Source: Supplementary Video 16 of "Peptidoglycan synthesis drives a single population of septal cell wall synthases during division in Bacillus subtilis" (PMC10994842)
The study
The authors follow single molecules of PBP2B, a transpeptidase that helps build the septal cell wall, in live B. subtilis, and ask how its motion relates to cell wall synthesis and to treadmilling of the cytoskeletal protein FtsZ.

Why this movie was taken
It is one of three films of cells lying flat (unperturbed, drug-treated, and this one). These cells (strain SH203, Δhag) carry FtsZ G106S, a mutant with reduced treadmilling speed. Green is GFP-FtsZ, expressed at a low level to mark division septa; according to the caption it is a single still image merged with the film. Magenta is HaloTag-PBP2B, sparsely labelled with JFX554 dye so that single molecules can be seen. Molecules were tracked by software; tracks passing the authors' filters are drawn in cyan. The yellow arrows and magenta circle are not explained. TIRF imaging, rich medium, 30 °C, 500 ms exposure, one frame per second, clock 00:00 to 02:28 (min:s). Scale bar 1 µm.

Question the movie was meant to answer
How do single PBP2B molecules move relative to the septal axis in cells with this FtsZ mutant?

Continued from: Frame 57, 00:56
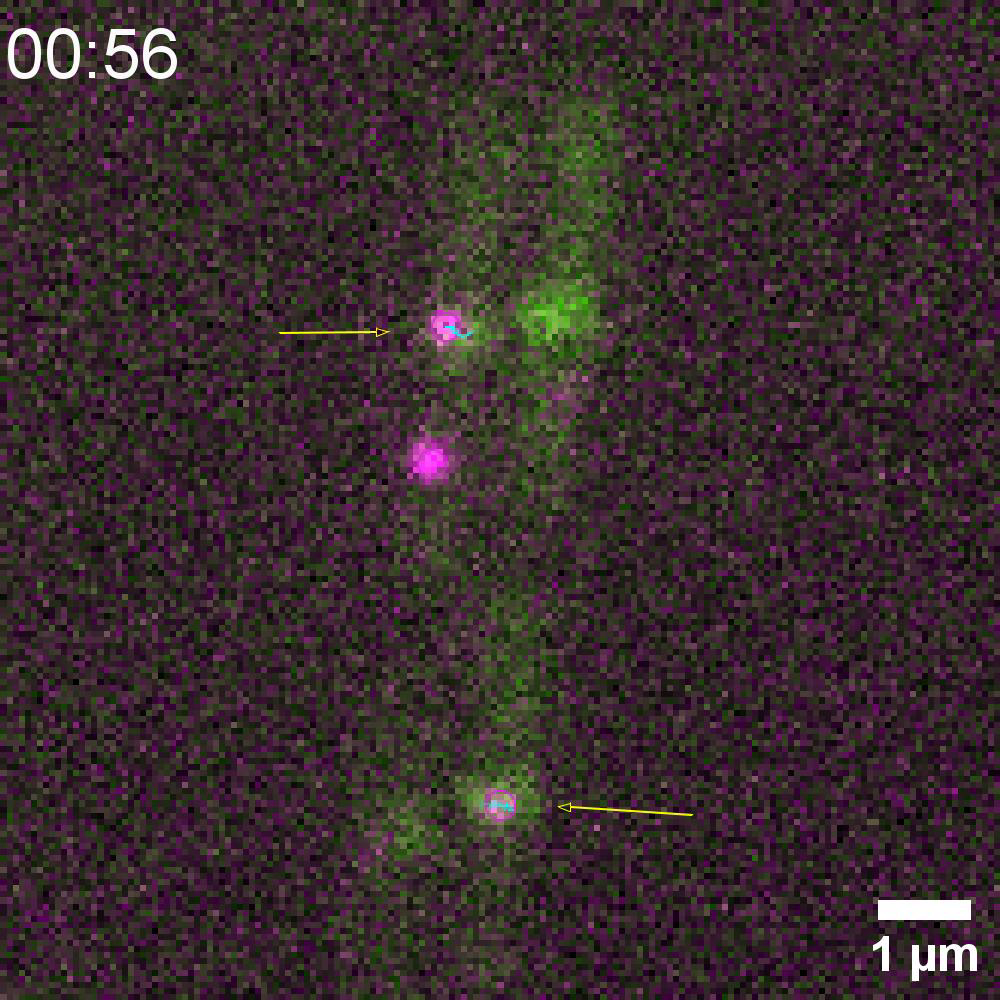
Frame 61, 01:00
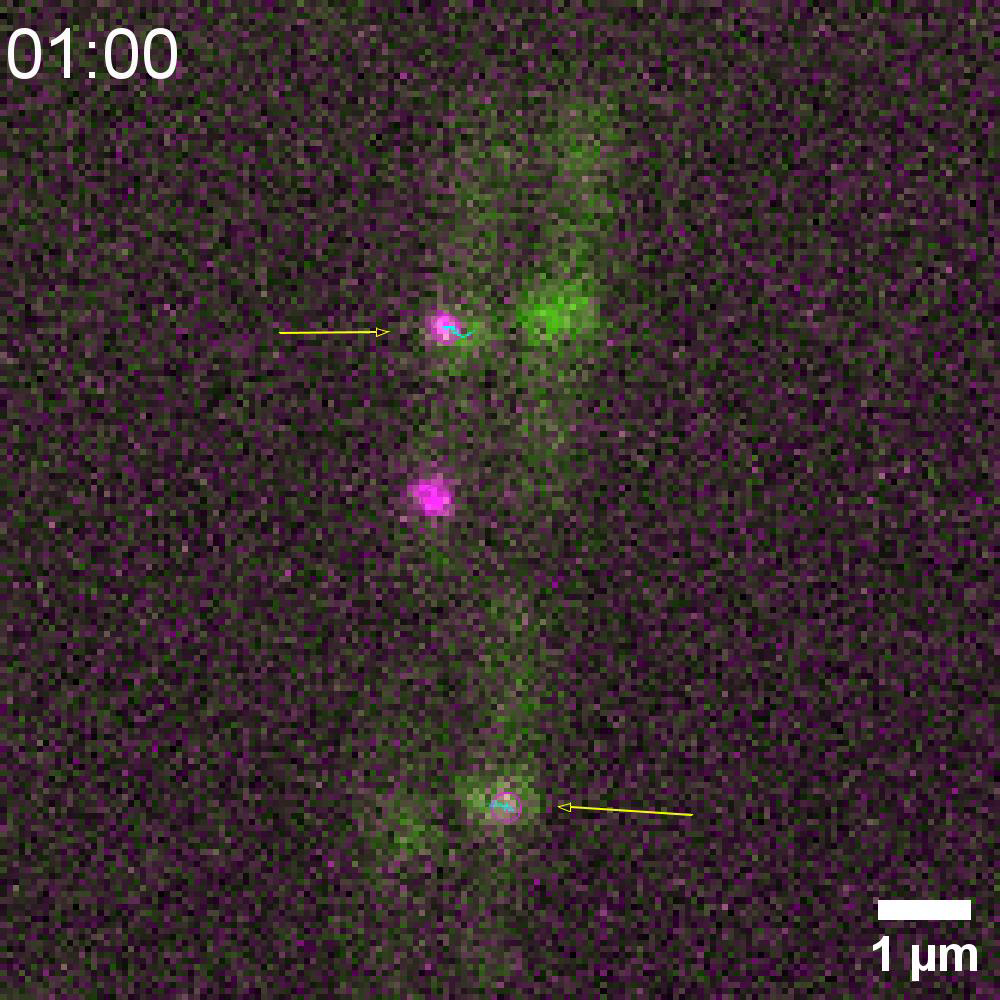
In the arrowed upper cell, PBP2B away from the septum keeps diffusing in the membrane while PBP2B at the septum stays held. The mobile one dims at 00:57 as it moves about 0.4 µm toward the septum, drifts back by 0.15 µm or so per second while brightening, then jumps about 0.5 µm farther away by 01:00. If this is one molecule, four steps give an apparent diffusion coefficient of roughly 0.03 µm²/s, a rough estimate only. The reversal and uneven steps argue against directed transport. Coming within about 1 µm of the septum did not lead to capture.

At the upper septum, PBP2B shifts by no more than a few hundredths of a micrometre over the same 4 s, too little to separate a pause from slow creep. Having mobile and held PBP2B in one cell suggests the septum supplies the anchor, through synthesis, FtsZ or other divisome partners. At the lower arrowed septum, PBP2B is moving again: it advances about 0.06 µm along the FtsZ band, roughly 15 nm/s, in the direction of its first run. The neighbouring cell's off-septal signal does not return.

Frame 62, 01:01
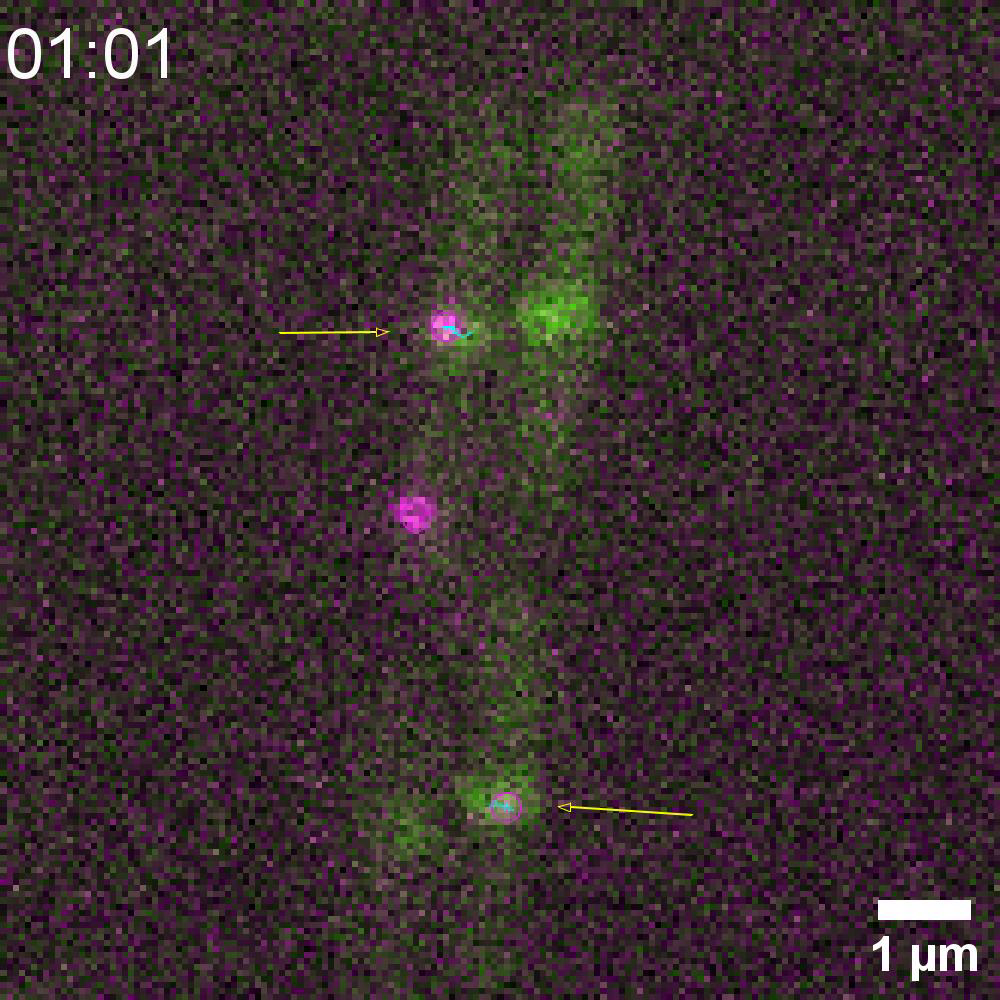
In the arrowed upper cell, the mobile PBP2B keeps exploring the membrane rather than settling. It moves about 0.25 µm obliquely in this second, toward the cell's side and slightly farther from the upper septum, now about 2 µm away. That step fits the rough diffusion coefficient I estimated before, and its sideways component again argues against transport along one axis. The molecule also dims, probably because faster movement spreads its light during the exposure, or because the curved membrane carries it away from the glass.

PBP2B at the upper septum shows no resolvable shift. One second of creep at the earlier 5–12 nm/s would be invisible here, so this neither supports nor weakens slow directed motion. What it does show is the contrast in mobility: one molecule covers a quarter micrometre while the septal one stays held. PBP2B at the lower arrowed septum remains dim but detectable; its slow advance is likewise too small to see in one second.

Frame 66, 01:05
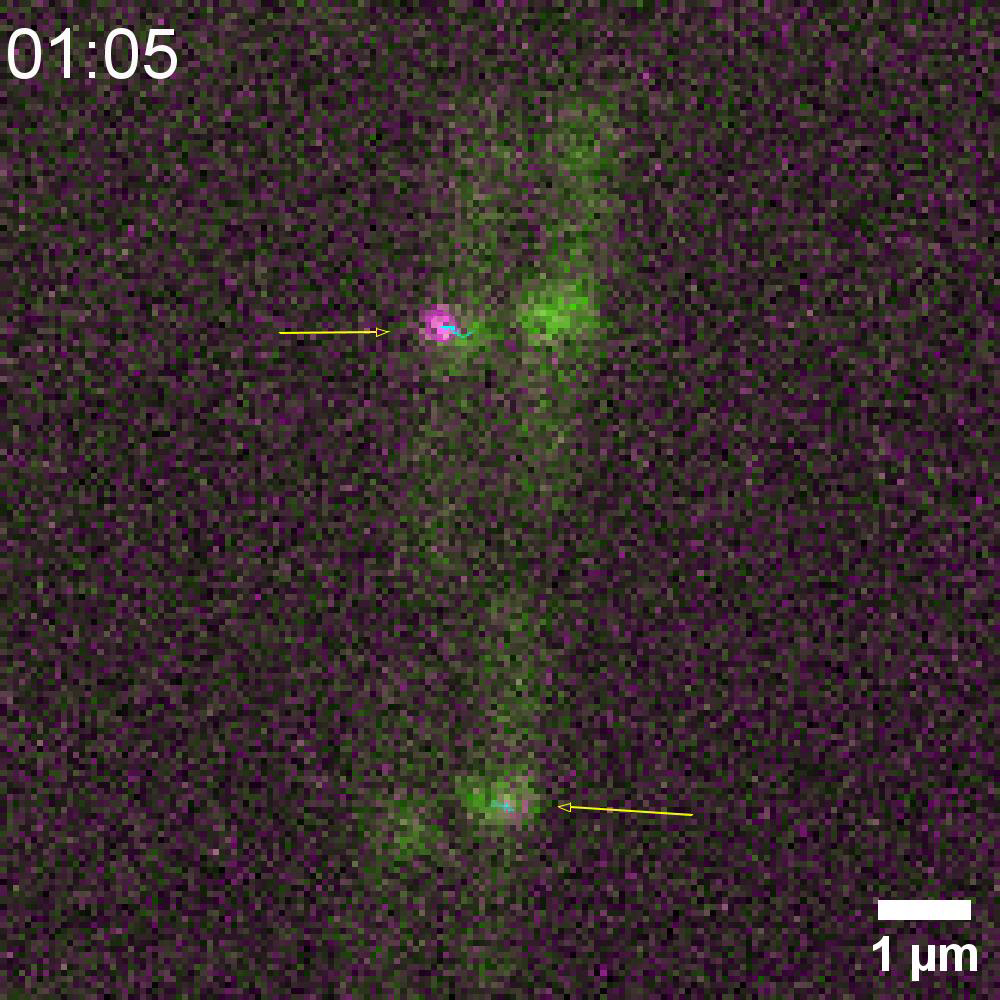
Both septal PBP2B signals advance slowly along their septal axes, in opposite directions. At the upper arrowed septum, bound PBP2B shifts roughly 0.05 µm toward the cell's side in 4 s, about 10–15 nm/s, in the same direction as before, so the slow spell was not a permanent arrest. At the lower arrowed septum, dim, flickering PBP2B moves about 0.07 µm across the FtsZ band to the far side, where its first run ended. Since about 00:52 it has repeated some 0.2 µm of that route at roughly 14 nm/s. Directed synthesis and slowed FtsZ both remain possible drivers.

The mobile PBP2B in the upper arrowed cell escapes detection without reaching a septum. It moves only about 0.07 µm by 01:02, then about 0.2 µm toward the cell's side by 01:03, dimming sharply, leaves a trace at 01:04 and is gone at 01:05. Such small steps make motion blur a weaker explanation for the dimming than I suggested. Gradual fading near the side fits membrane curving away from the glass, though blinking or bleaching is possible.

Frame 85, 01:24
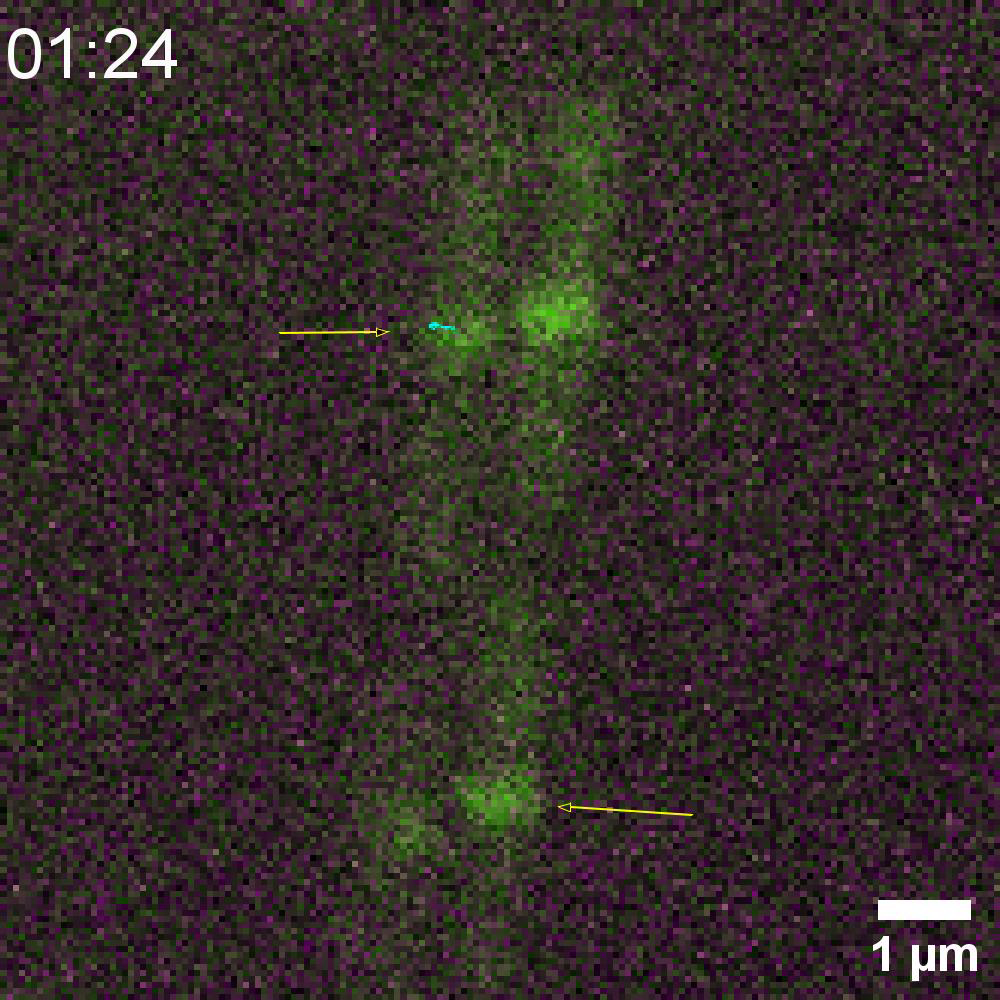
At the upper arrowed septum, PBP2B finishes a slow, one-way run along the septal axis and is then lost. It advances about 0.1 µm toward the cell's side by 01:18, mostly at 5–10 nm/s, with the newest track positions bunching as if it stalls or turns around the curved edge. Over roughly 50 s it has covered about 0.45 µm, near 9 nm/s. Its signal declines gradually through the interval and is gone by 01:24, which fits leaving the TIRF field better than one abrupt bleaching step, though release is possible. The track loses its oldest positions, so its visible length understates the run.

At the lower septum, PBP2B flickers at the far side of the FtsZ band and is lost by about 01:08, at the end of its second outward run. Away from the septa, a bright molecule appears in the neighbouring cell at 01:08. Weaker signal lies about 0.9 µm away from 01:11 to 01:18, staying within about 0.1 µm. It sits roughly 0.5 µm from that cell's midline, at or beyond its edge, so it could be PBP2B held at the cell's side or dye stuck to the glass.

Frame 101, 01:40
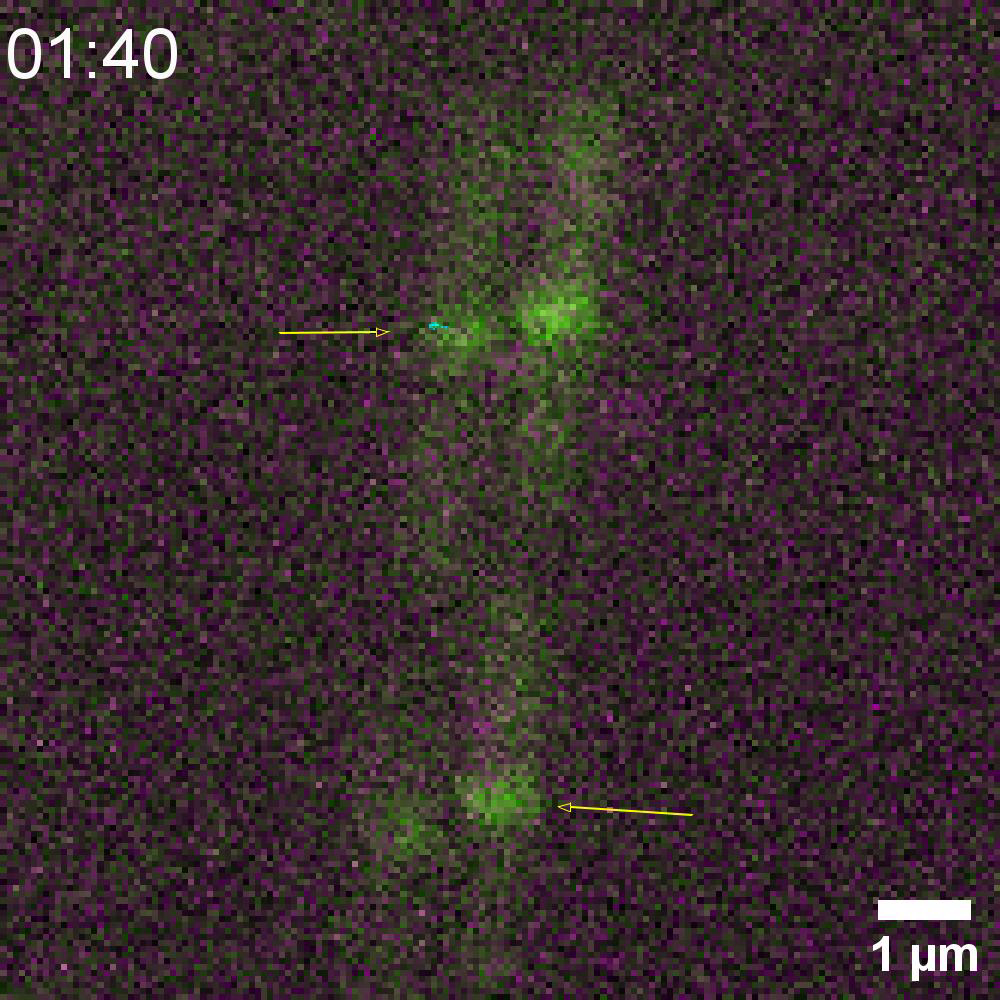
Neither arrowed septum holds a visible PBP2B molecule through this interval, so the labelled molecules that remain mostly diffuse and pause only briefly. At the upper arrowed septum nothing clearly returns, and the track only loses its oldest positions. That run has therefore ended for the observer, but loss around the cell edge, bleaching and release remain indistinguishable.

One PBP2B molecule slows near the lower arrowed septum without lasting capture: a bright signal lies about 0.6 µm along the cell from the FtsZ band at 01:29 and fades to a trace within 1–3 s. A weaker signal appears about 1.1 µm from the unarrowed upper septum at 01:35 and flickers within about 0.2 µm of that place until about 01:39, perhaps one molecule wandering slowly. Coming close to FtsZ is thus not enough for stable binding; probably a free divisome site or active synthesis partner is also needed. By 01:40 only weak, smeared signals remain, including one beside the upper neighbouring cell, consistent with fast diffusion or molecules out of focus. With FtsZ still, none of this separates synthesis from treadmilling as the driver.

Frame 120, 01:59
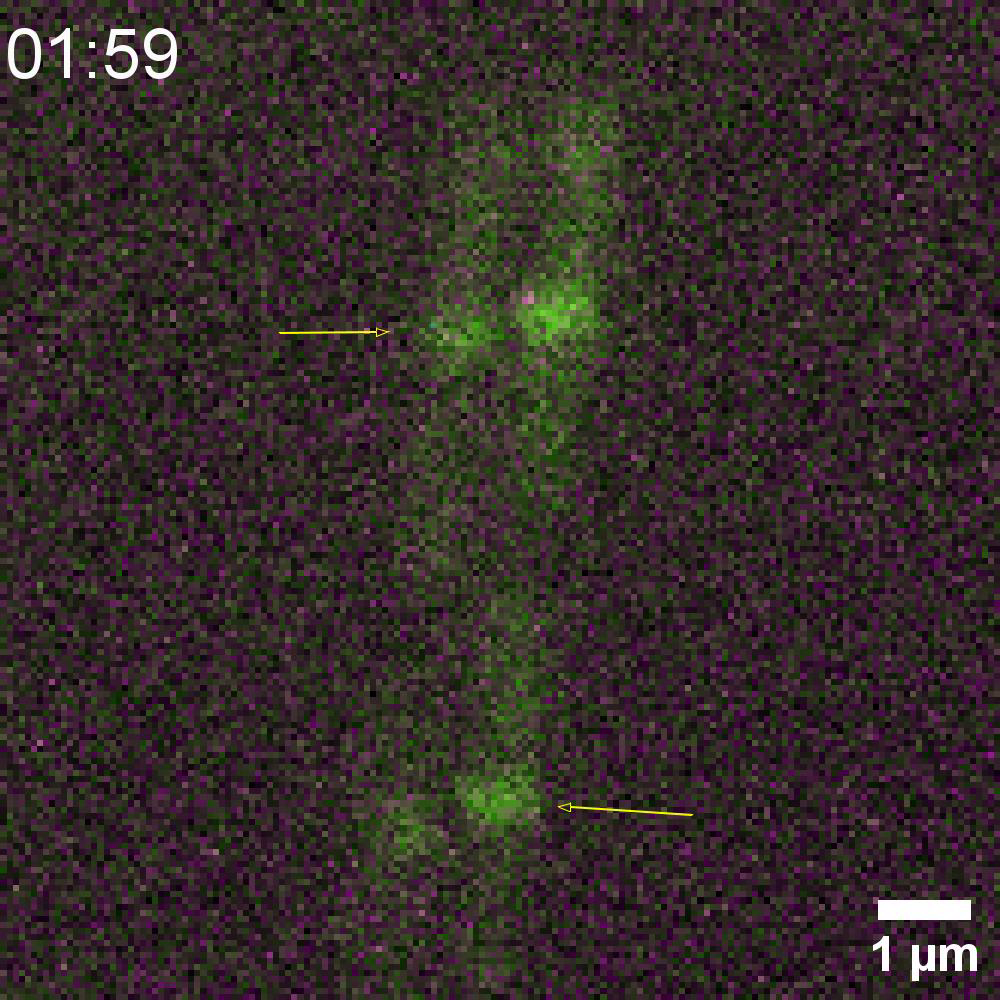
At the unarrowed upper septum, PBP2B makes repeated contacts but is not seen to settle into slow directed motion. A bright molecule, or small group, slows about 0.2 µm from the middle of the FtsZ band at 01:43 and is gone by 01:45. Another bright signal lies about 0.8 µm off the band at 01:48, closes to within about 0.5 µm by 01:49 and is gone one second later. A weaker one sits at the band's side at 01:55–01:56, vanishes, and a faint trace appears about 0.3 µm farther along the cell at 01:59. Steps of 0.3 µm or more and gaps of seconds fit loose diffusion past the septum better than synthesis or FtsZ-driven motion, although separate visitors are possible.

Neither arrowed septum regains a clear PBP2B molecule, and the last accepted track has shrunk almost to a point without new positions.

Faint signal beside the neighbouring cell recurs until about 01:54 close to its 01:40 position, roughly 0.9 µm from that cell's midline and so apparently outside it. Glass-bound dye is likely there. This spot is more than 1 µm from the one that lingered beside the same cell before 01:20, so it does not settle what that one was.

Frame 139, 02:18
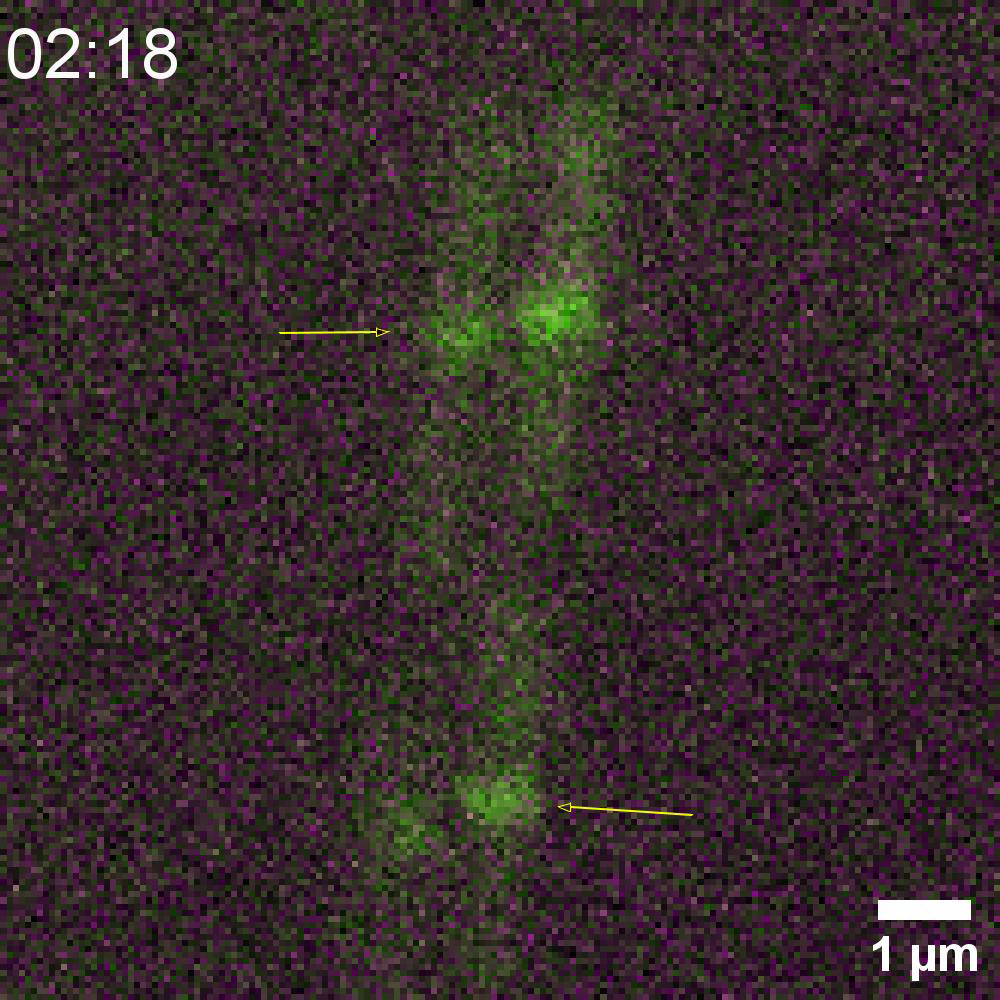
PBP2B at the unarrowed upper septum makes another brief contact and again fails to enter sustained septal motion. Between 01:59 and 02:02 the signal shifts about 0.3 µm back along the cell, brightens sharply at the edge of the FtsZ band for 2 s, and is gone at 02:03. If this is one molecule, reversing its earlier outward shift supports diffusion around the septum with momentary slowing over steady carriage by FtsZ or synthesis-driven movement. A new visitor is also possible, and bleaching, release or passage around the cell edge could each explain the loss.

From 02:03 to 02:18, no septum shows a clearly held PBP2B molecule, and only weak haze remains along the cells, which may be fast-moving PBP2B or cellular background. The last accepted track has also expired. Labelled molecules are probably being depleted by bleaching, so this quiet spell need not mean that septal synthesis has stopped; unlabelled PBP2B could still be working unseen.

